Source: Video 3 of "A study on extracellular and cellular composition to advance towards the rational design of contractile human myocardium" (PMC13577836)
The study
The authors cast heart muscle cells (cardiomyocytes) and cardiac fibroblasts, both derived from human induced pluripotent stem cells (line ESi007-A), in a hydrogel within a hexagonal polycaprolactone fibre scaffold made by melt electrowriting. They compare two hydrogels, fibrin and GelMA, and several cardiomyocyte:fibroblast ratios.

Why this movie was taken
It belongs to a set recording the spontaneous activity of living tissues in culture. If Video 3, the tissue is fibrin with cells at 9:1 and a 35-layer scaffold, age not clearly stated; Video 4 is the GelMA counterpart; Video 5 is fibrin without added fibroblasts on a 20-layer scaffold, at 2 weeks. It is a single panel that looks like transmitted light, with no apparent fluorescent marker, label, clock or scale bar. Frame interval and playback speed are not given.

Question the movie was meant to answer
Does the tissue move spontaneously, and if so, how is any movement distributed over the cell-filled areas and the scaffold, and over time?

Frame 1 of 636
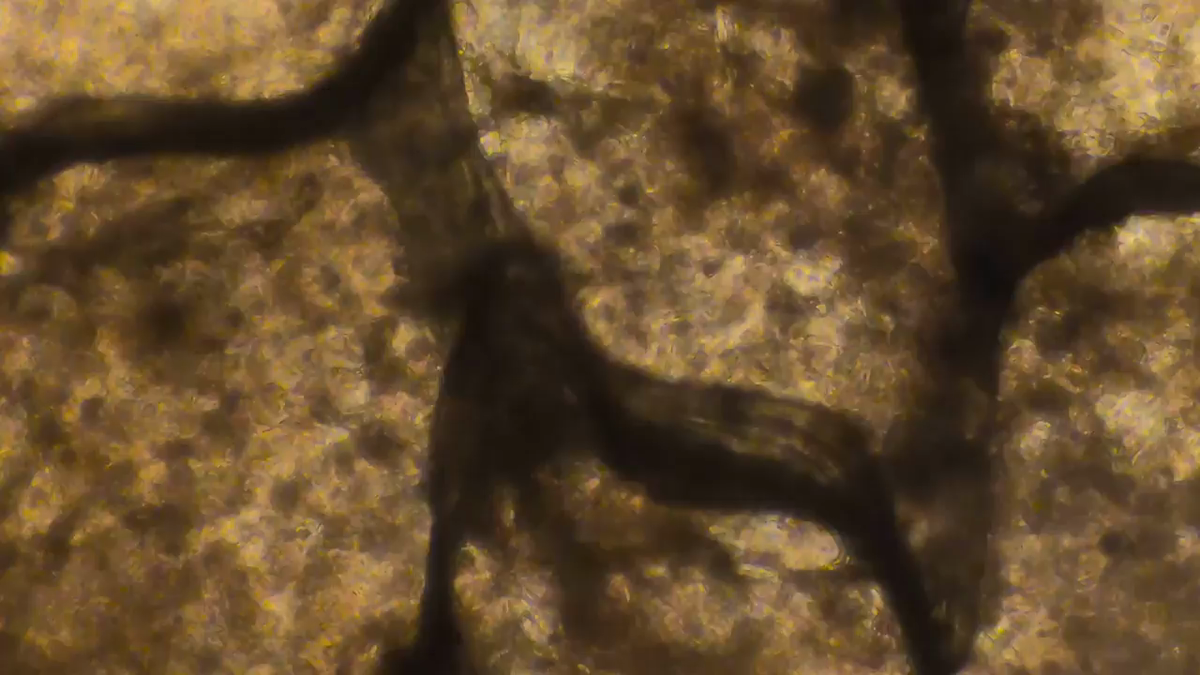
The engineered heart tissue consists of iPSC-derived cardiomyocytes, probably with some cardiac fibroblasts, held in a soft hydrogel inside a hexagonal polycaprolactone mesh. Such immature cardiomyocytes are known to depolarise without a pacemaker. Each action potential admits calcium, which triggers further release from the sarcoplasmic reticulum and makes the sarcomeres shorten. Gap junctions can pass the excitation between cells, while the gel and cell adhesions carry the force to the fibres, which bend and recoil. Fibroblasts add and remodel matrix, which can aid force transfer but can also stiffen the tissue. The movie therefore asks whether the cells beat unprompted, whether neighbouring pores beat together, and whether the walls are pulled along.

Here the cells and gel fill every pore in view as a thick, mottled layer that reaches the fibre walls without an obvious gap, so a mechanical link is plausible. Single cells and striations cannot be resolved, and the denser patches are probably cell clusters. The stacked fibres, seen as fine parallel lines where a wall leans over, form curved and tilted walls rather than a regular hexagon. Tissue compaction may have buckled them, but casting or handling could have too. One frame cannot tell whether the tissue is contracted or relaxed.

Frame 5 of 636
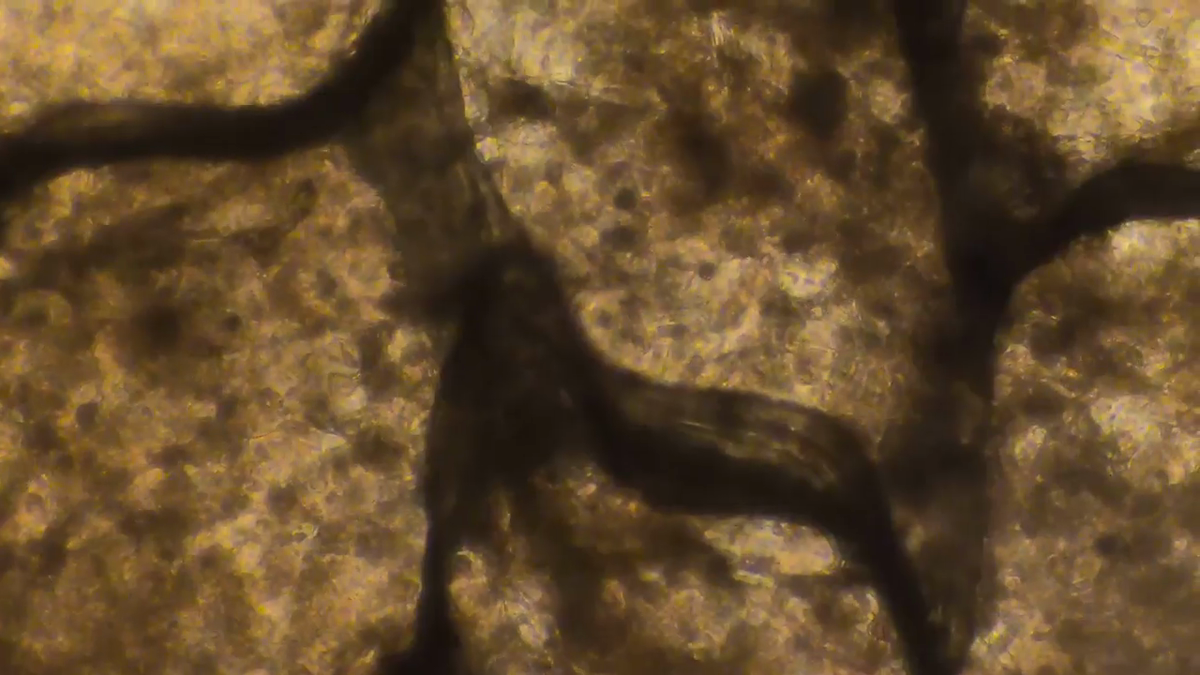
The tissue is probably contracting and carrying its scaffold with it. The wall junction beside the central pore moves steadily towards that pore over these frames, and the cell-filled gel on both sides travels with it, as expected if the gel is mechanically linked to the fibres. The oblique wall moves sideways about as far as the junction, and everything also shifts towards the small pore beyond the oblique wall, so most of the motion is shared by the whole field.

A shared shift alone could be stage movement, but the displacement is graded. The gel above the outer branch moves sideways about twice as far as the gel in the large pore on the opposite side, and the wall across the central pore moves less than the junction, so that pore narrows slightly. Rigid drift would not do this.

If this is a beat, cardiomyocytes are shortening as calcium activates their sarcomeres. The large common part could be dragged by cells outside the field, while the small narrowing could come from cells here. Recoil and repetition would be needed to confirm beating.

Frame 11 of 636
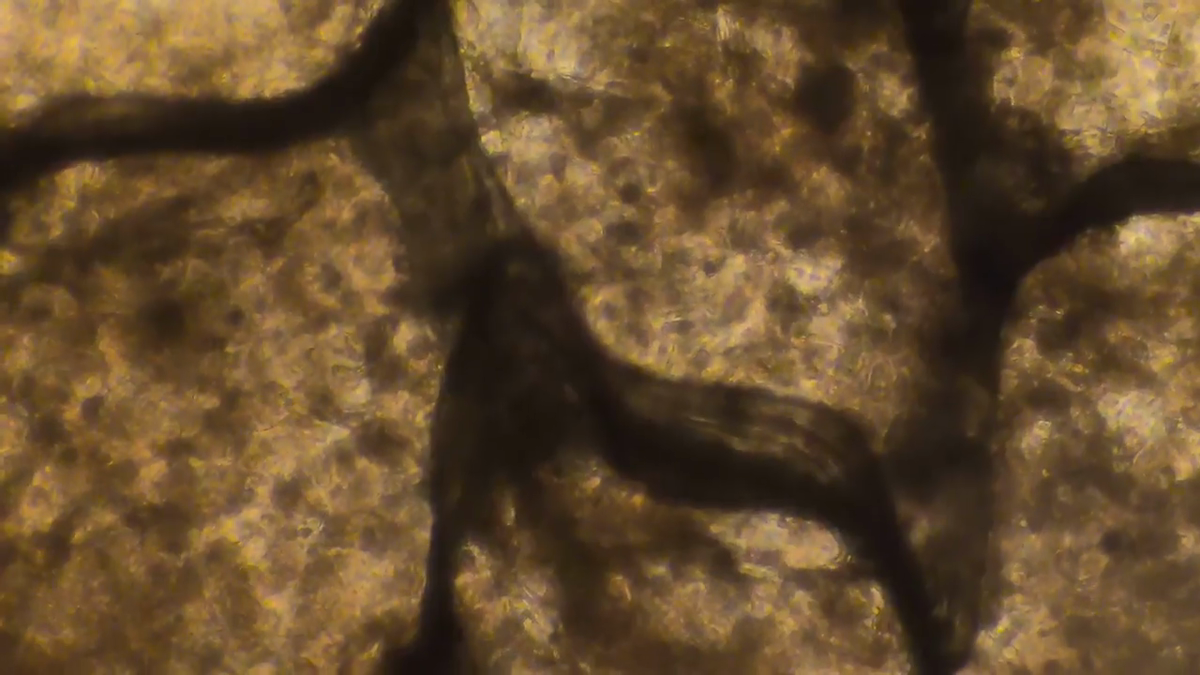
The tissue recoils and carries its scaffold back, which completes one pull and release. The junction, the oblique wall, the outer branch and the gel between them are still displaced at frame 7 but have returned by frame 9, slightly overshooting into the central pore, and lie within about a pixel or two of their frame 1 positions by frame 11. The shift of the oblique wall into the central pore is therefore the return stroke, not a second pull.

Such a recoil fits relaxation: cardiomyocytes lower their calcium, chiefly by SERCA uptake into the sarcoplasmic reticulum and by sodium-calcium exchange, crossbridges detach, and the bent fibres and stretched gel release stored elastic energy. The small overshoot suggests that the construct springs back rather than creeping.

Gel and fibres return together without visible slip, which fits firm attachment. A stage nudge and return could imitate the shared part, but not the greater sideways travel of the gel beyond the junction. Repetition is still needed to show that this is a rhythm.

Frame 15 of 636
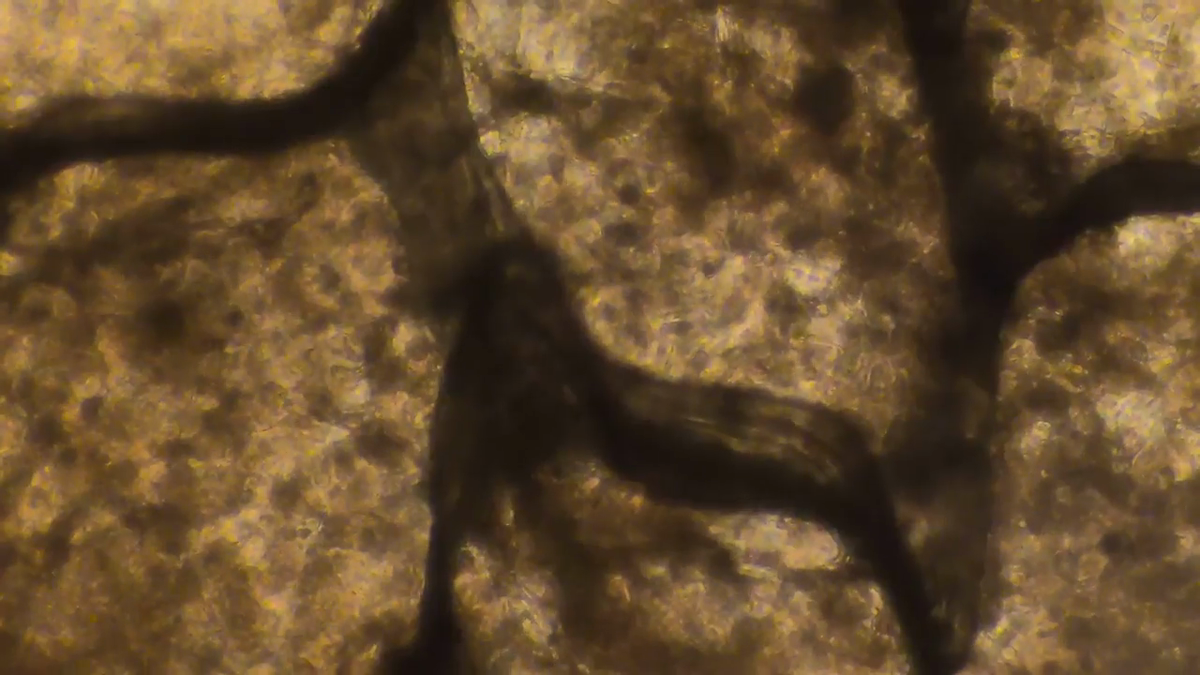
The tissue settles back to rest after its recoil. The oblique wall, its fibres, the pale gel beneath it and the wall junction all shift back by only about a pixel, which removes the small overshoot left by the return stroke, and by frame 15 they lie almost where they were at frame 1. The contraction therefore left no lasting displacement here.

This looks like the end of relaxation: most crossbridges would have detached, cytosolic calcium would be approaching its diastolic level, and the viscous gel would be damping the last movement of the fibres. The movement is small but shared by every region, so it is mechanical settling of the construct rather than activity of particular cells. The denser cell clusters keep their spacing, and the cells that produced the pull remain unidentified.

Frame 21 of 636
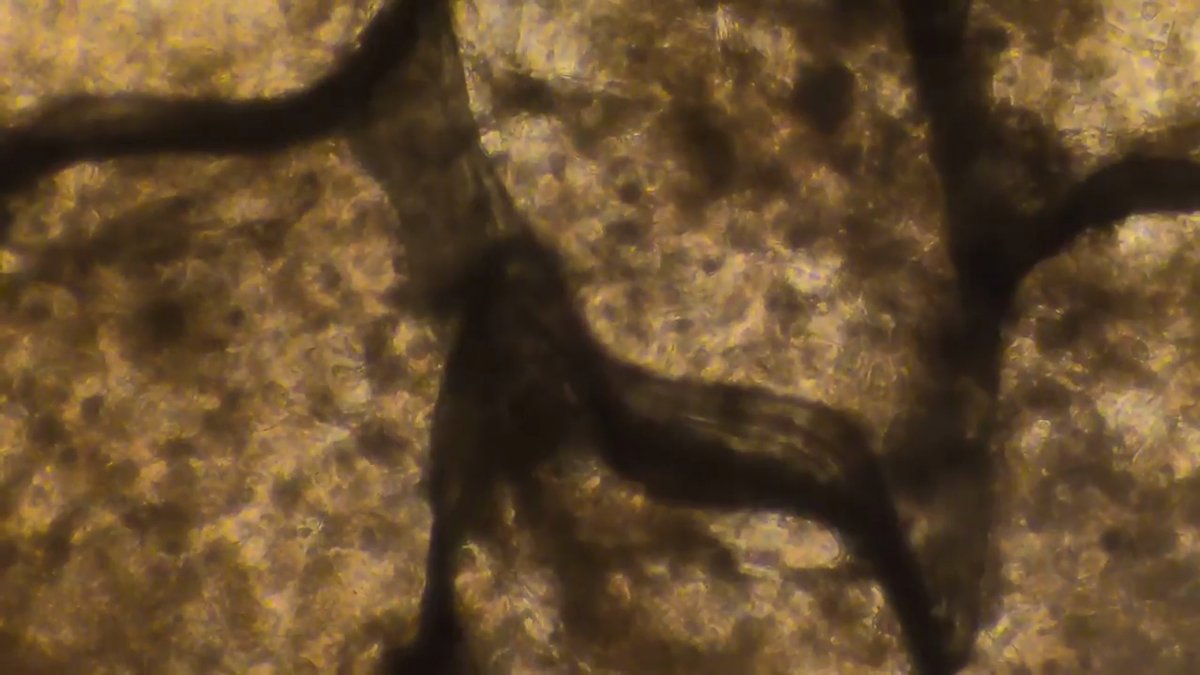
The tissue is at rest between movements. From about frame 15 to frame 19 the walls, their fibres, the gel and the cell clusters stay within a fraction of a pixel of the positions they had before the first pull, so the scaffold has returned fully rather than being held under tension.

This stillness fits diastole, with cytosolic calcium low, few crossbridges attached and the fibres unloaded. At frame 21 the whole field makes a slight shift into the central pore, larger than the variation during the quiet frames. It may be the first sign of a new movement, but it is too small to identify alone.

One pull, one recoil and one rest make spontaneous beating likely, although repetition is still lacking. Without a known frame interval, the length of the rest cannot be converted into seconds.

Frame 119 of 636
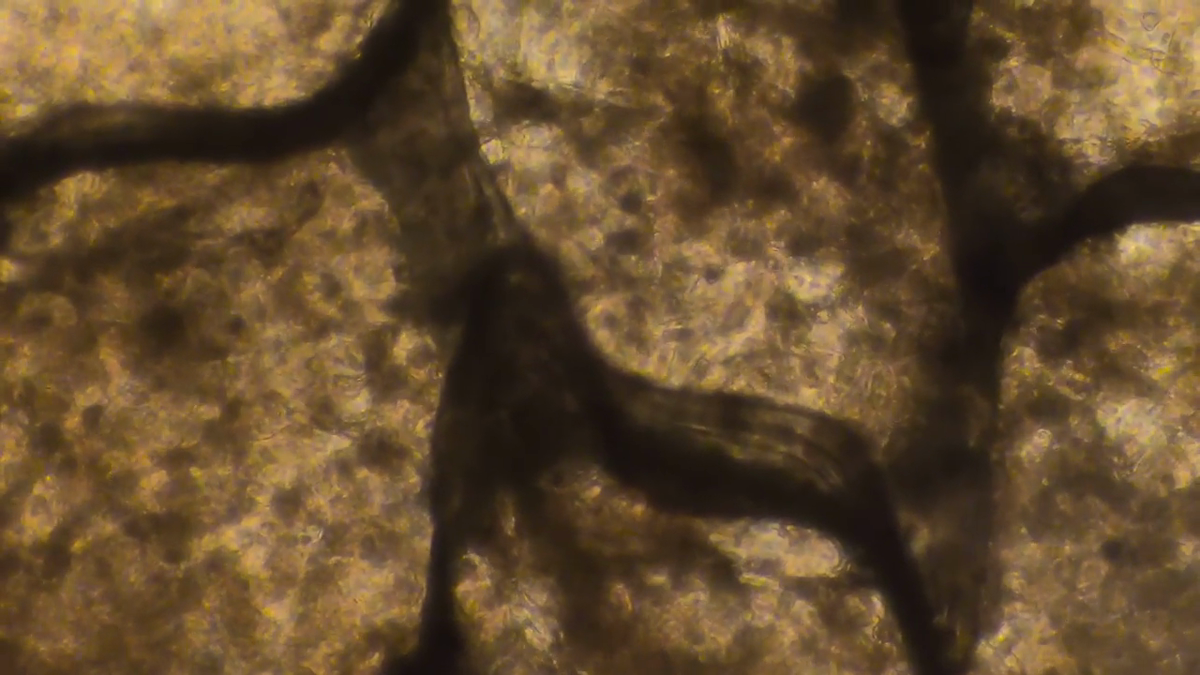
The tissue is beating: five pulls peak near frames 25, 49, 71, 93 and 115, separated by 22 to 24 frames, each followed by recoil and roughly ten quiet frames. The quiet phases would be diastole, with low cytosolic calcium, and each quick shift a calcium-triggered contraction. At frame 119 the latest beat is nearly over, since the sideways displacement has mostly recovered.

The walls and clusters nevertheless lie about nine pixels, under one percent of the field width, further towards the pore beyond the oblique wall than at frame 21. This is not contraction, because it grows while the sideways pull is being released. The resting position also stepped this way after the beat near frame 25 and partly back after the one near frame 49, so beats seem to make the construct slip or settle in small jumps.

All pores move within about a sampled frame of each other, which fits gap-junction coupling but also passive dragging. Pore filling, wall shape and cluster spacing are unchanged, with no visible detachment.

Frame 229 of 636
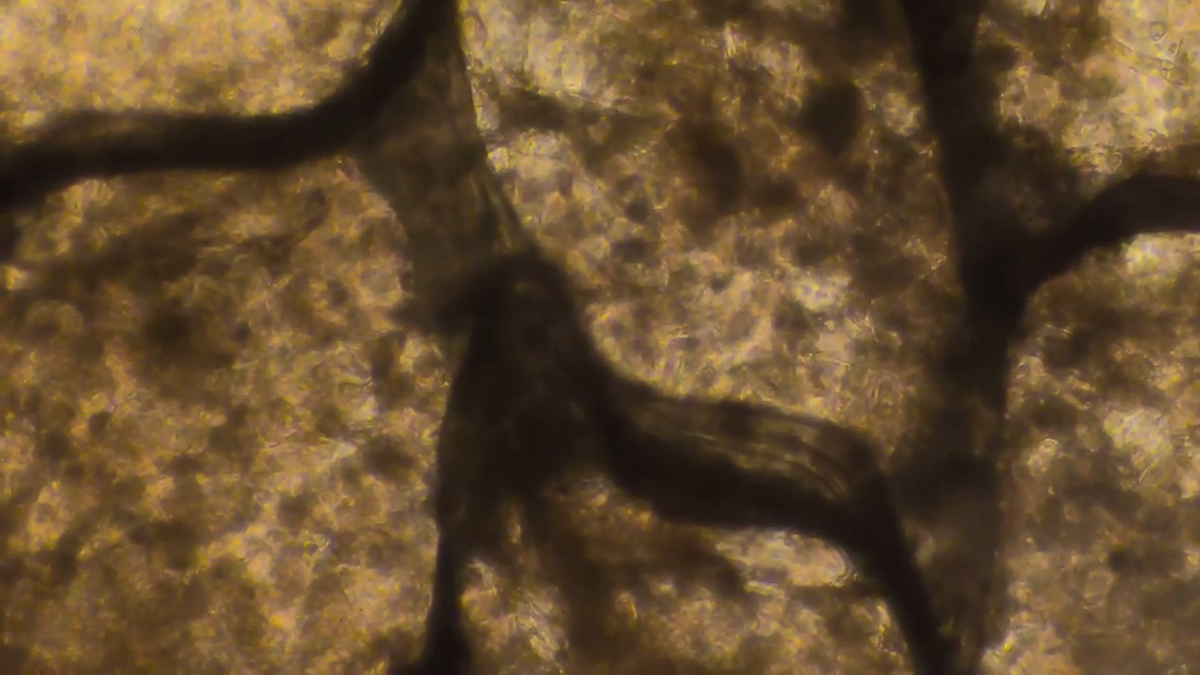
The tissue keeps beating, with peaks near frames 135, 155, 179, 201 and 225. In the last cycle the wall junction, with its branch and adjoining gel, stays still for about ten frames, begins to move toward the central pore around frame 221, is most displaced near frame 224 and is back near its resting place by frame 229. This fits calcium-triggered shortening, followed by calcium removal, crossbridge detachment and elastic return of the fibres.

The oblique wall moves almost as far as the junction, so the whole region is pulled together, by only about half a percent of the field width. On top of this the tissue shortens by roughly 0.15 percent across the field, and the central pore narrows slightly. Local cardiomyocytes may therefore contribute, but single force-producing cells cannot be singled out.

Compared with frame 119, walls and clusters throughout the field rest further outward and further towards the pore beyond the oblique wall. The change comes in small steps at beats while the quiet phases stay nearly flat, so the construct probably slips or settles a little with each contraction. Cluster spacing shows no visible compaction.

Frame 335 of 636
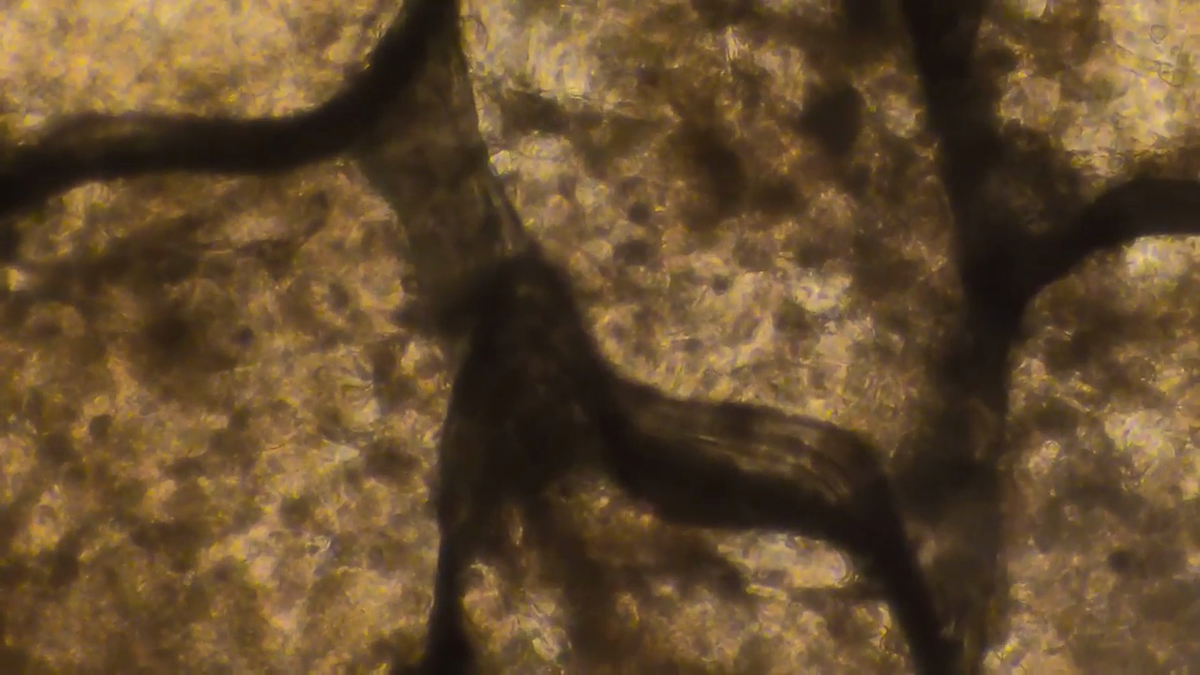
The tissue is caught recoiling from a beat that peaked near frame 333, the fifth in this interval after peaks near 245, 267, 287 and 311. At frame 335 the walls and gel have recovered less than half of their sideways displacement. The pull is of ordinary size, and the oblique wall, its fibres and the pale gel beneath it take a full part, moving about as far as the junction. Cardiomyocytes would now be lowering calcium, largely through SERCA, while the bent fibres restore the rest position.

The near match with frame 229 is partly a coincidence of phase. The resting position continued to creep outward and towards the pore beyond the oblique wall until the beat near frame 311, and then stepped partly back. A reversal fits a construct shifting on its support better than growing contracture, which should act in one direction.

The tissue again shortens by about 0.14 percent across the field during the beat, so it is not merely carried along rigidly. Pore filling and attachment persist; compaction or matrix remodelling by fibroblasts usually takes hours to days, so its absence here says little about them.

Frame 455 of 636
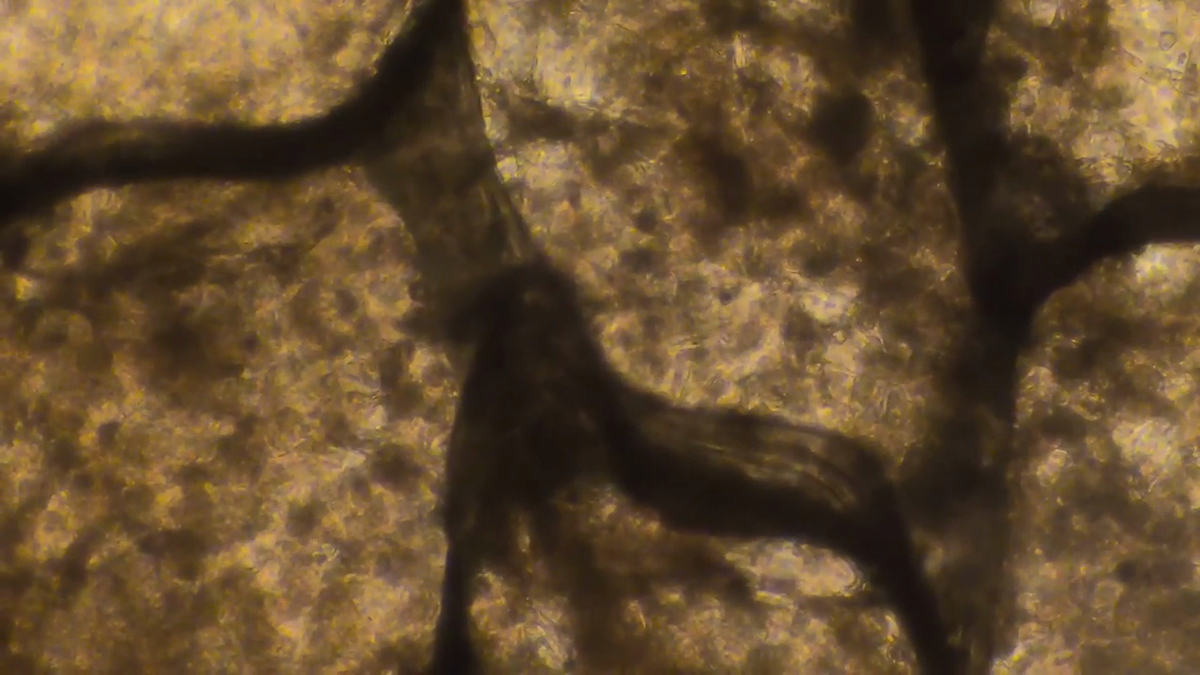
The tissue is still beating, with five further pulls peaking near frames 353, 373, 395, 417 and 439, and frame 455 falls in the following rest. In the last cycle the wall junction, its branch, the oblique wall and the gel move toward the central pore together, are most displaced near frame 439, recover most of the distance by frame 445 and then settle outward by a further pixel or less. The outward motion over these last frames is thus relaxation, with calcium falling and the fibres springing back, rather than a pull.

Compared with rest just before the beat near frame 333, walls and clusters sit outward and further towards the pore beyond the oblique wall, by a little under one percent of the field width. The largest steps follow the beats near frames 353 and 373, while the tissue barely moves in the quiet phases between beats. A smooth drift of the stage would continue through rest, so beat-driven slipping of the construct or incomplete recoil is more likely.

The pores keep their resting shape and the clusters their spacing, so the cells are not visibly compacting the gel. Local force and electrical coupling between pores remain unresolved.

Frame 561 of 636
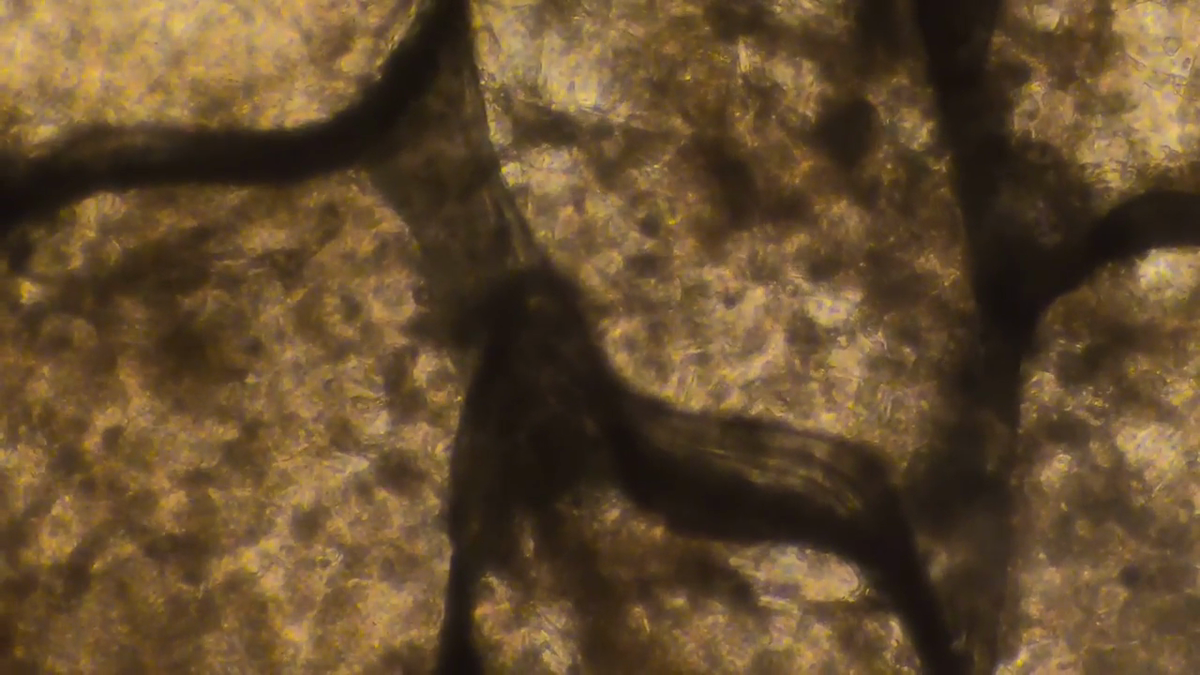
The tissue beats on, with peaks near frames 461, 481, 501, 523 and 545, and each pull remains reversible. In the last cycle the wall junction, its branch, adjoining gel and a nearby dense cluster move toward the central pore from about frame 541, are most displaced near frame 546, recover most of the way by frame 551 and settle by about frame 553. The tissue then stays nearly still to frame 561. The main recoil is about as fast as the pull, with a short slower tail, which fits elastic fibres helping the cells to relengthen as calcium is removed.

The oblique wall moves as far as the junction, so the whole region is carried together. Whole-stage motion is still an unlikely cause, because the displacement is graded: the gel above the outer branch moves nearly twice as far sideways as the gel in the large pore on the opposite side, and the field shortens by about 0.13 percent. Cells within the field may thus be shortening, or the gel may be compressed between pulls from elsewhere.

Compared with frame 455, all walls and clusters rest slightly further outward and towards the pore beyond the oblique wall, again mostly in small steps at each beat, while pore shape and attachment persist.

